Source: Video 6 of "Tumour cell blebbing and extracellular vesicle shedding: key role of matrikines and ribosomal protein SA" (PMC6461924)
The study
The authors expose cultured human tumour cells to elastin degradation products (EDPs), peptide fragments released when elastic fibres of the extracellular matrix are broken down. They examine cell shape, the cell surface, the cytoskeleton, released material and invasion, and look for the receptor and signalling involved.

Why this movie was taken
It is part of the work on signalling and the actomyosin cytoskeleton. HT-1080 human fibrosarcoma cells express mCherry-tagged myosin light chain (MLC, red), a component of the myosin motor that contracts the actin network. The cells are in culture dishes with 50 µg/mL EDPs; a companion movie shows cells without EDPs. It is a single 3D view inside a gridded box, made from spinning disk confocal z-stacks (0.5 µm steps, stated as about 22 s apart). The printed clock runs from 0:00:00 to 0:07:25; when EDPs were added relative to it is not stated. Scale bar 15 µm.

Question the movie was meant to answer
How are myosin light chain and cell shape arranged in cells exposed to EDPs, and do they change over time?

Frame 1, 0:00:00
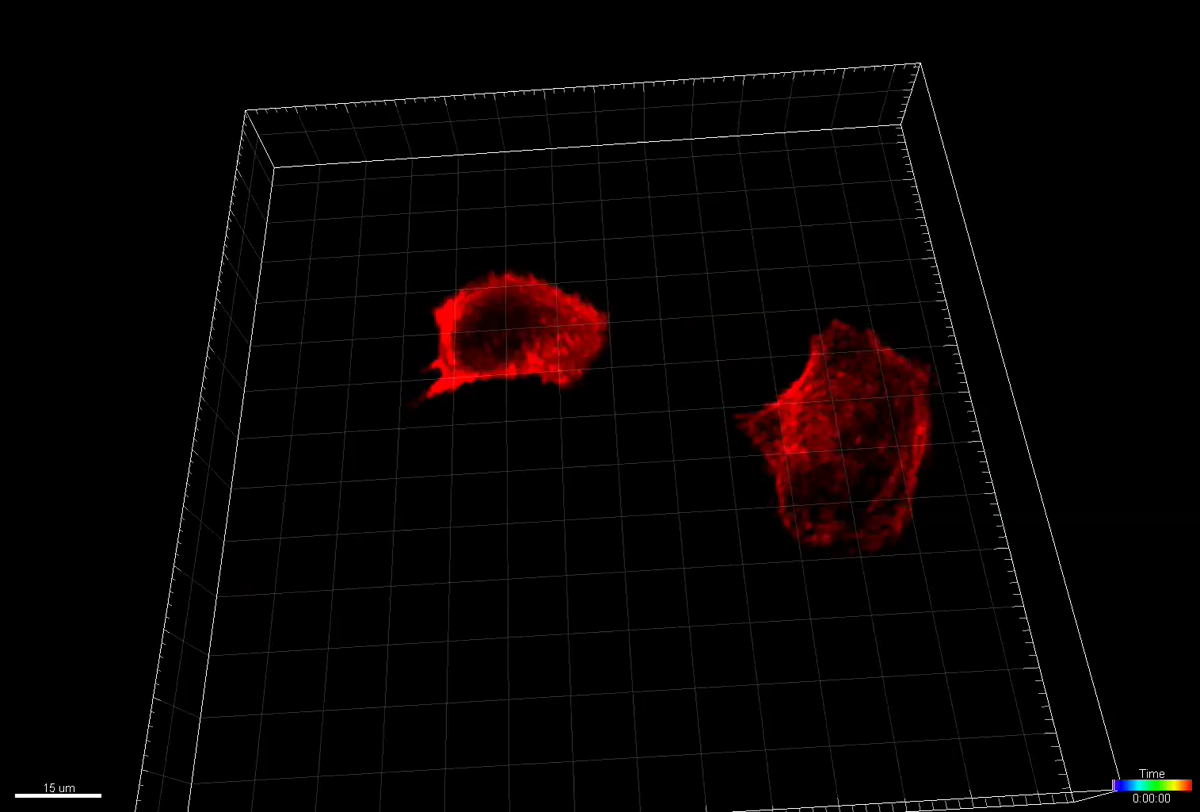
These HT-1080 fibrosarcoma cells generate force with myosin II, whose filaments slide actin and so tension the cortex beneath the membrane and the bundles anchored to adhesions. Phosphorylation of its light chain, by kinases such as ROCK and MLCK, switches the motor on. High cortical tension tends to round cells or drive blebbing, whereas anchored bundles hold a spread shape. The experiment asks whether elastin fragments, acting through a surface receptor, shift this balance. mCherry-MLC reports where the motor accumulates, not whether it is phosphorylated.

At clock zero the EDPs are already present for an unstated time, so this is not an untreated baseline. Both cells are attached and polarised rather than rounded. The more compact cell concentrates MLC at its margin, most strongly at one end and along a smooth edge running into a pointed process, probably a contractile rear or retraction fibre. Its MLC-poor oval is probably the nucleus. The larger, angular cell has weaker, punctate MLC, with denser lines along an inward-curving edge and the opposite flank, as expected of actomyosin arcs under tension between adhesions. Small irregular projections roughen both margins, but one frame cannot show whether they are blebs, ruffles or fixed spikes.

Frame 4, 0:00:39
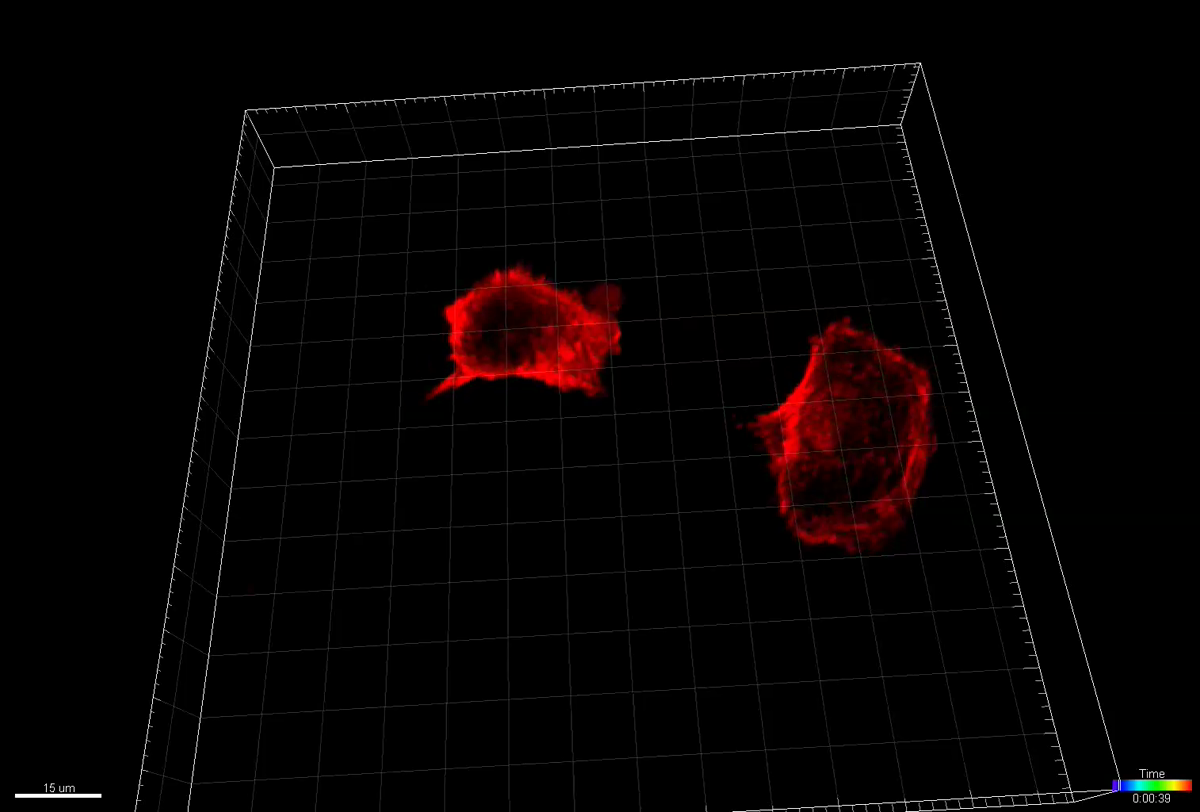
The compact cell pushes out a bleb-like bulge at its front while its rear draws in, as expected if myosin contraction both pressurises the cytoplasm and pulls the tail. By 39 s a rounded bulge about 7 µm across stands on the front's upper shoulder, where the margin was smooth at 19 s. The faint haze seen at 19 s lay lower, around the front's tip, and that strip now holds MLC. The bulge has dim, even MLC and no dense rim, as expected of a young bleb: pressure drives cytoplasm into membrane that has detached from, or lost, its cortex. In other blebbing cells actin, then myosin, reassembles under the membrane later and pulls it back.

The rear margin advances by about 2 µm and the tail tip by about 3 µm, mostly after 19 s, supporting the earlier reading of a contractile rear. The neighbour's far margin shifts by less than 1 µm, so this is not simply drift.

The larger cell withdraws the flank that bears its side projection by about 2 µm. The projection narrows towards a spike while MLC looks sharper along the adjoining edge, probably from local retraction under tension. Without the control, none of this can be assigned to EDPs.

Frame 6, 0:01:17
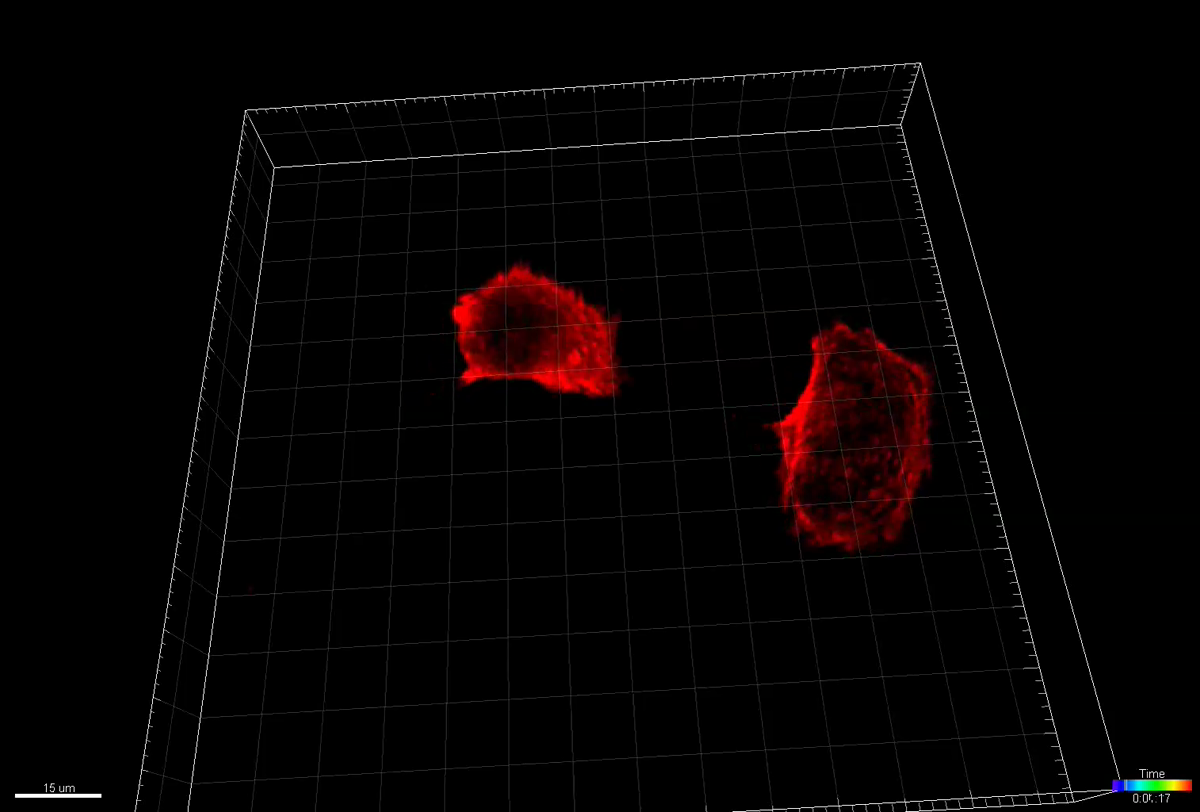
The compact cell is pulling in its tail while the bleb at its opposite end has gone. By 58 s the outer 3 µm or so of the bulge is lost and a nearly straight margin rich in MLC squares off the shoulder at its base. The front margin beside it also pulls back by about 2 µm over the same 19 s, so an advancing front did not simply absorb the bulge. Such a short life fits a bleb better than a stable lobe, with the cortex probably reassembling across its base and hauling the membrane back, although no dense MLC rim was caught around the bulge itself. No detached fragment is visible beside it, which argues against shedding.

The tail shortens steadily by about 6 µm in 38 s, leaving a stub at the end of the smooth, MLC-rich edge. The rear body margin advances only 1–2 µm and the lower front corner 2–3 µm, so this is mainly tail recoil after adhesions slip or release.

The larger cell also withdraws its side spike, by roughly 3 µm, and MLC now forms a more continuous line along that flank, as expected when tension straightens a bundle between remaining adhesions. Its tapered end becomes blunter.

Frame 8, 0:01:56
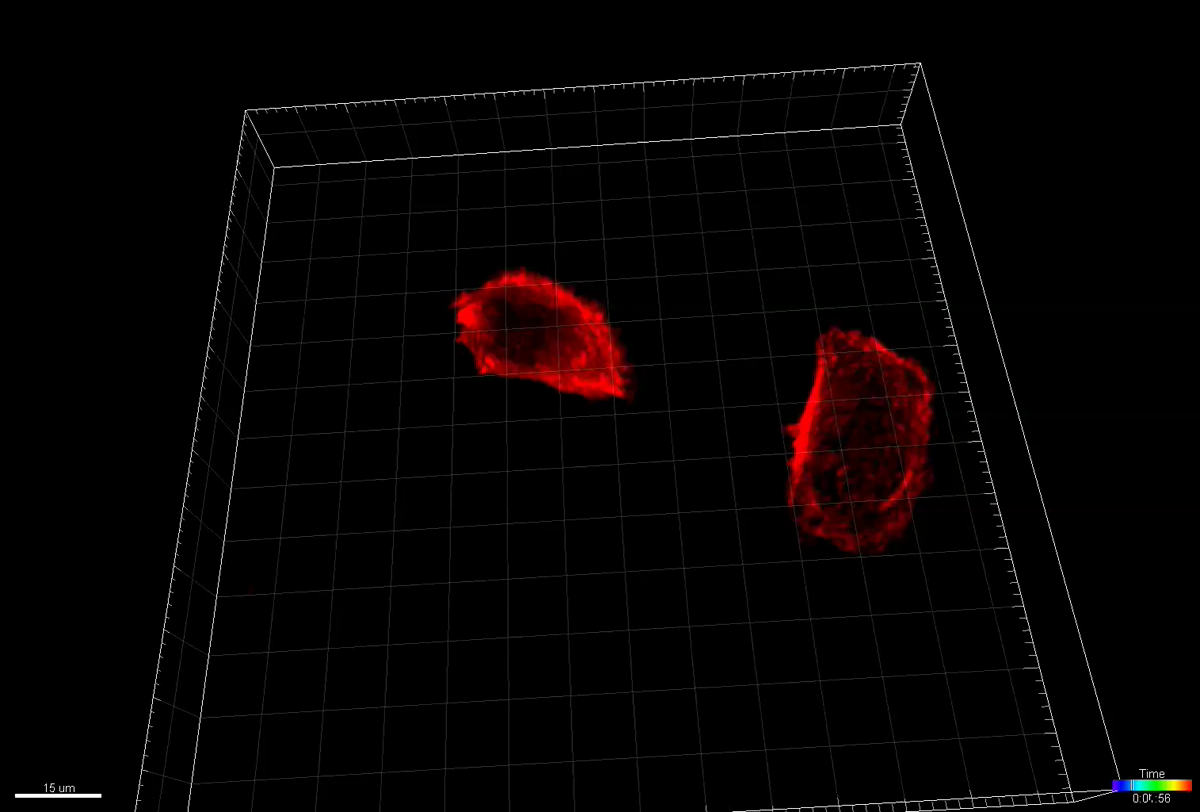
Both cells finish retracting their anchored points, and their myosin condenses along the margins left behind. The compact cell absorbs its tail stub, whose corner moves in by about 3–4 µm, mostly by 1:37. At the opposite end its upper corner smooths away while the lower one draws out by about 2 µm into a tapered tip, so the cell becomes almond-shaped. MLC stays dense at the rear pole, but the dim central region widens and the rim stands out more, probably because cortical myosin is gathering at the edge; a change in cell height could look similar. No new bleb appears.

In the larger cell the spike is still a thin thread at 1:37, then shortens to a nub by 1:56 as the flank moves in by 1–2 µm. MLC there thickens into one nearly straight cable, which strengthens the earlier bundle reading: losing an intermediate adhesion probably lets contraction straighten the edge between the remaining anchors. The opposite flank barely moves, so the retraction is local.

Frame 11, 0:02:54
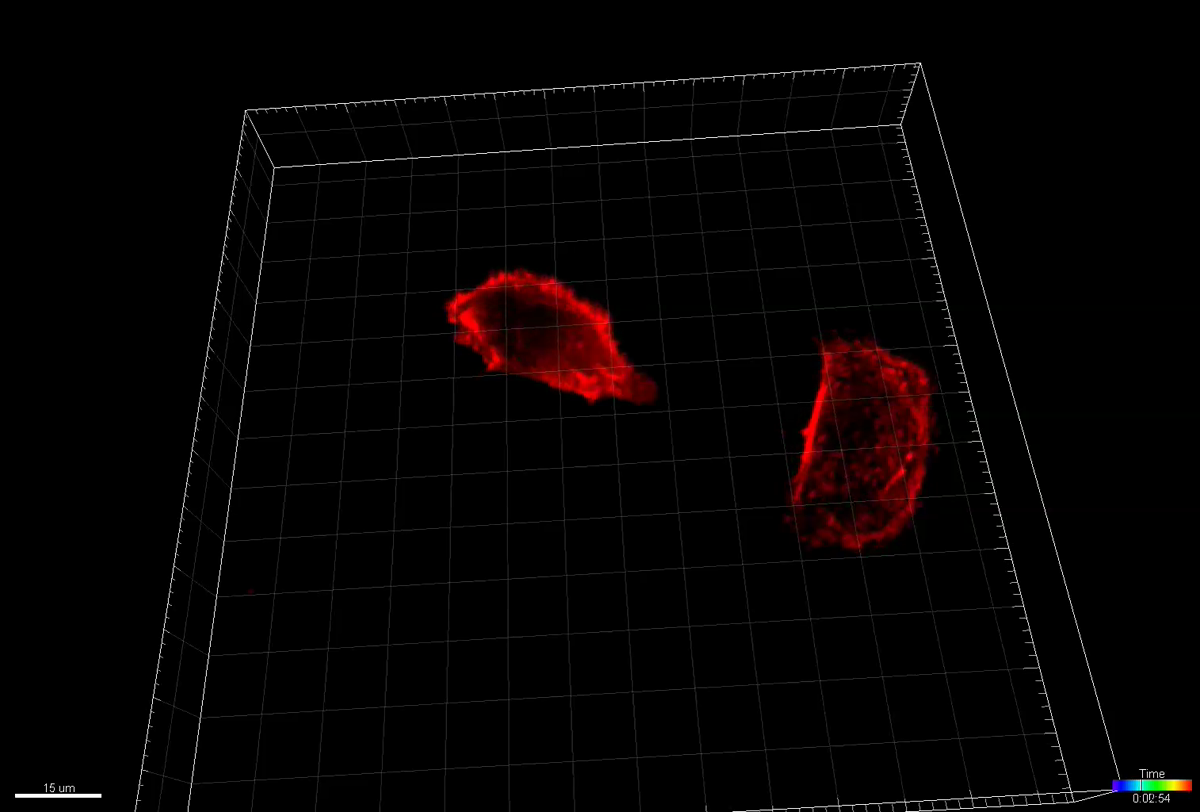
The compact cell blebs again at its front pole, but at the other corner from its first bulge, while its rear stops advancing. A small dim swelling appears at the tapered lower tip by 2:16, becomes a blunt, more MLC-rich end by 2:35, and gives way to a rounded bulge about 5 µm long by 2:54. This bulge has dim, even MLC and no dense rim, whereas MLC outlines the cell body just behind it. That fits cytoplasm pushed through a locally weak or detached cortex, with myosin not yet recruited; a thin actin-driven lobe remains possible. It stands roughly 20 µm from the shoulder that bulged at 0:39, so the cell favours one pole without reusing a single weak spot. The rear margin shifts outward by about 1 µm, so steady body translocation is not accompanying the bulge.

The larger cell continues contracting locally. Its spike shrinks to a tiny nub and the flank moves in by about 2 µm, leaving the MLC cable thinner and straighter, as expected under tension. Faint MLC specks outside its retracting end and lower corner are probably retraction fibres.

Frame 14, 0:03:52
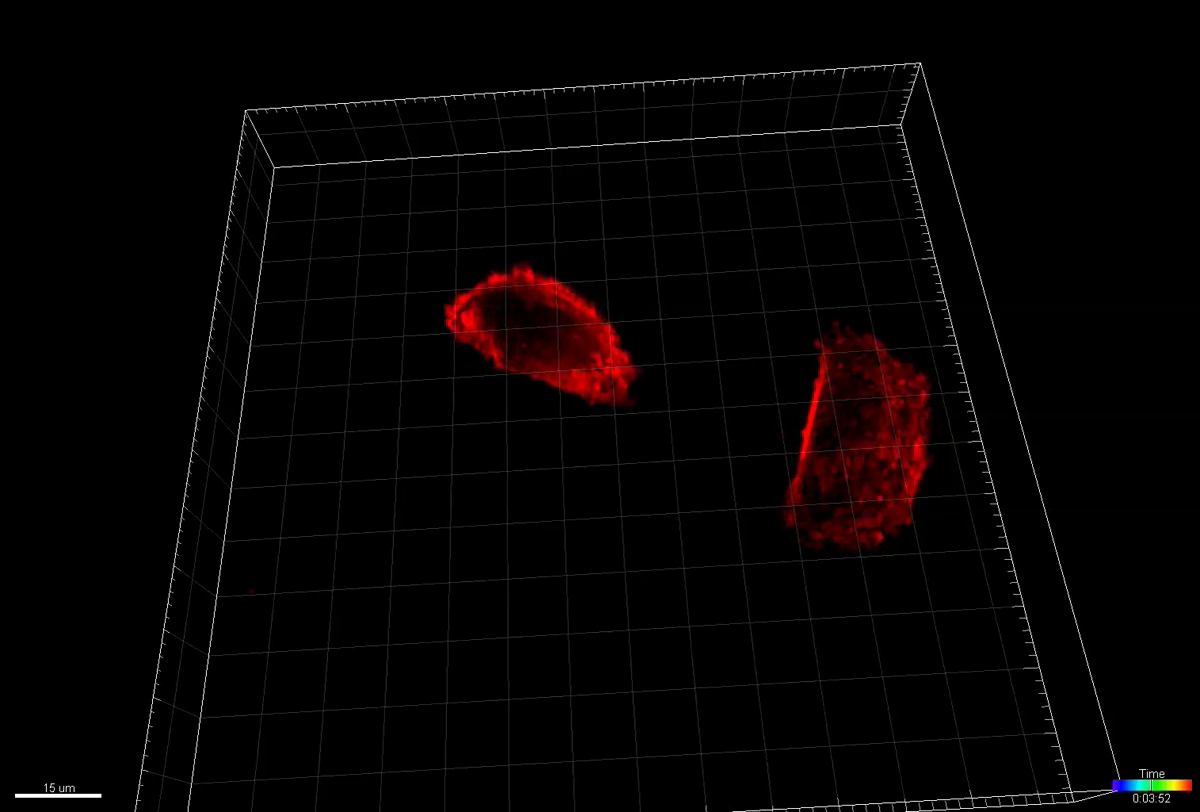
The compact cell retracts its bleb, and myosin lines the margin left behind. The dim bulge shortens by about 4 µm within 20 s, so that by 3:14 the tip is back where it stood before the bulge, now outlined by MLC. Myosin was never caught inside the bulge itself, so the frames show a rimmed base and not the retraction machinery at work. The tip then stays put, becoming ragged and filled with MLC puncta by 3:52. A dim bulge, quick withdrawal and an MLC-lined edge fit a bleb better than a stable lobe, with cortex probably reassembling under the bare membrane and myosin pulling it in. The withdrawal is faster than the 1–2 min usually given for bleb retraction [PMC4632591], so the bleb reading stays provisional. A faint fringe outside the pole may be small new protrusions. The rear stays in place, so these bulges have not yet carried the cell forward.

The larger cell keeps its straight MLC cable, but lines near the opposite flank and the arc at its lower end break into puncta. Those bundles are probably disassembling while the cable stays anchored, although a change in cell height could contribute. Its upper end extends fine projections by 1–2 µm, a small reversal of its earlier retraction.

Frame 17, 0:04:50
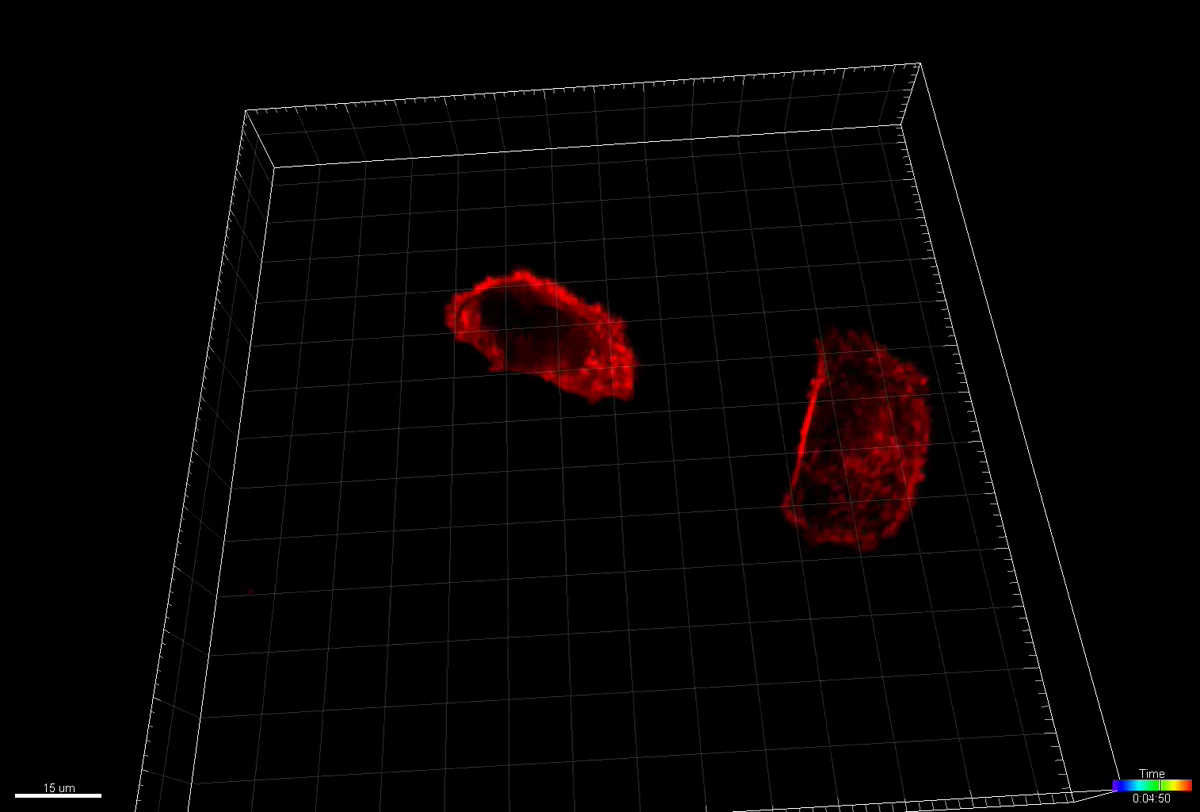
The compact cell runs another, smaller bleb-like cycle at the same corner as the last one, and again myosin packs the margin afterwards. The pole squares off by 4:12. A dim bulge 2–3 µm long protrudes at its lower corner by 4:31, within about 1 µm of the 2:54 bulge. By 4:50 the bulge has withdrawn to a blunt margin packed with MLC puncta. A corner already filled with puncta has therefore bulged again, so the myosin there did not prevent blebbing. The smaller bulge may mean that this cortex resists pressure better, or simply that sampling missed its peak. The adjoining upper shoulder also moves out by about 2 µm and holds puncta, so the pole broadens. The tip and rear have hardly moved since 3:52, so repeated blebbing still yields no net advance.

The larger cell keeps its straight MLC cable, which looks thinner by 4:50. Its lower anchored corner briefly draws out a short point and then partly withdraws it, probably a small protrusion. MLC remains punctate between the cable and the opposite flank, with a diffuse patch now inside that flank, consistent with redistribution within the cortex, although cell height could contribute.

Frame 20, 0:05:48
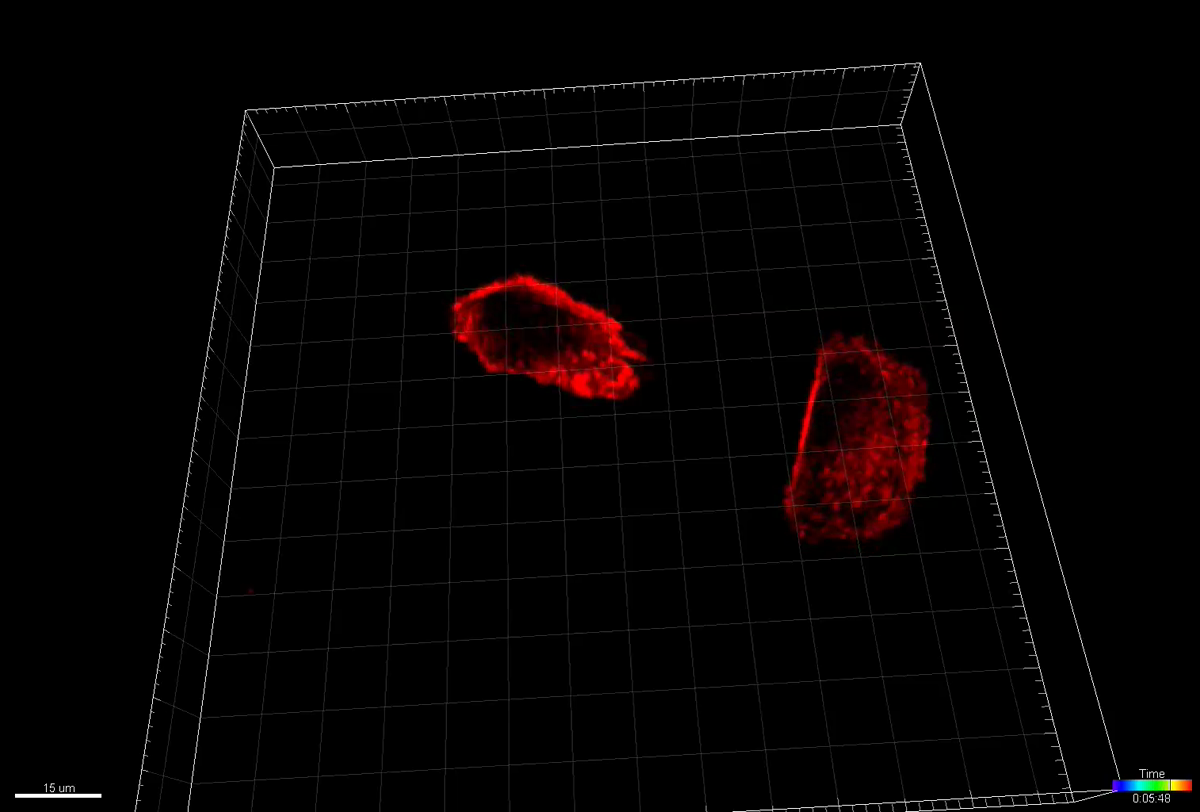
The compact cell blebs from its upper shoulder, the other corner of the pole from the lower tip that bulged at 4:31. By 5:10 a bulge about 4 µm wide stands there with a dim centre and, for the first time, a faint MLC rim, as expected if myosin is already joining a cortex rebuilding under the membrane. It lies roughly 18 µm from the 4:31 bulge but only about 5 µm from the site of the 0:39 one, so both corners of this pole have now bulged twice. That argues against pressure simply escaping beside the newly reinforced tip, and fits two recurrently weak corners. By 5:29 little more than a haze remains of the bulge, a ragged MLC-dense projection stands about 9 µm below it, and a dim swelling appears under the lower lobe.

By 5:48 that swelling has gone and MLC condenses into a blunt lower lobe and a pointed upper projection with a notch between them, probably from uneven contraction of the recovering cortex. The rear draws in by about 1 µm and its lower margin smooths, a small resumption of rear retraction.

The larger cell keeps its cable while its upper projections shorten. MLC forms coarser puncta across its lower half and a less distinct line at the opposite flank, consistent with continued bundle remodelling.

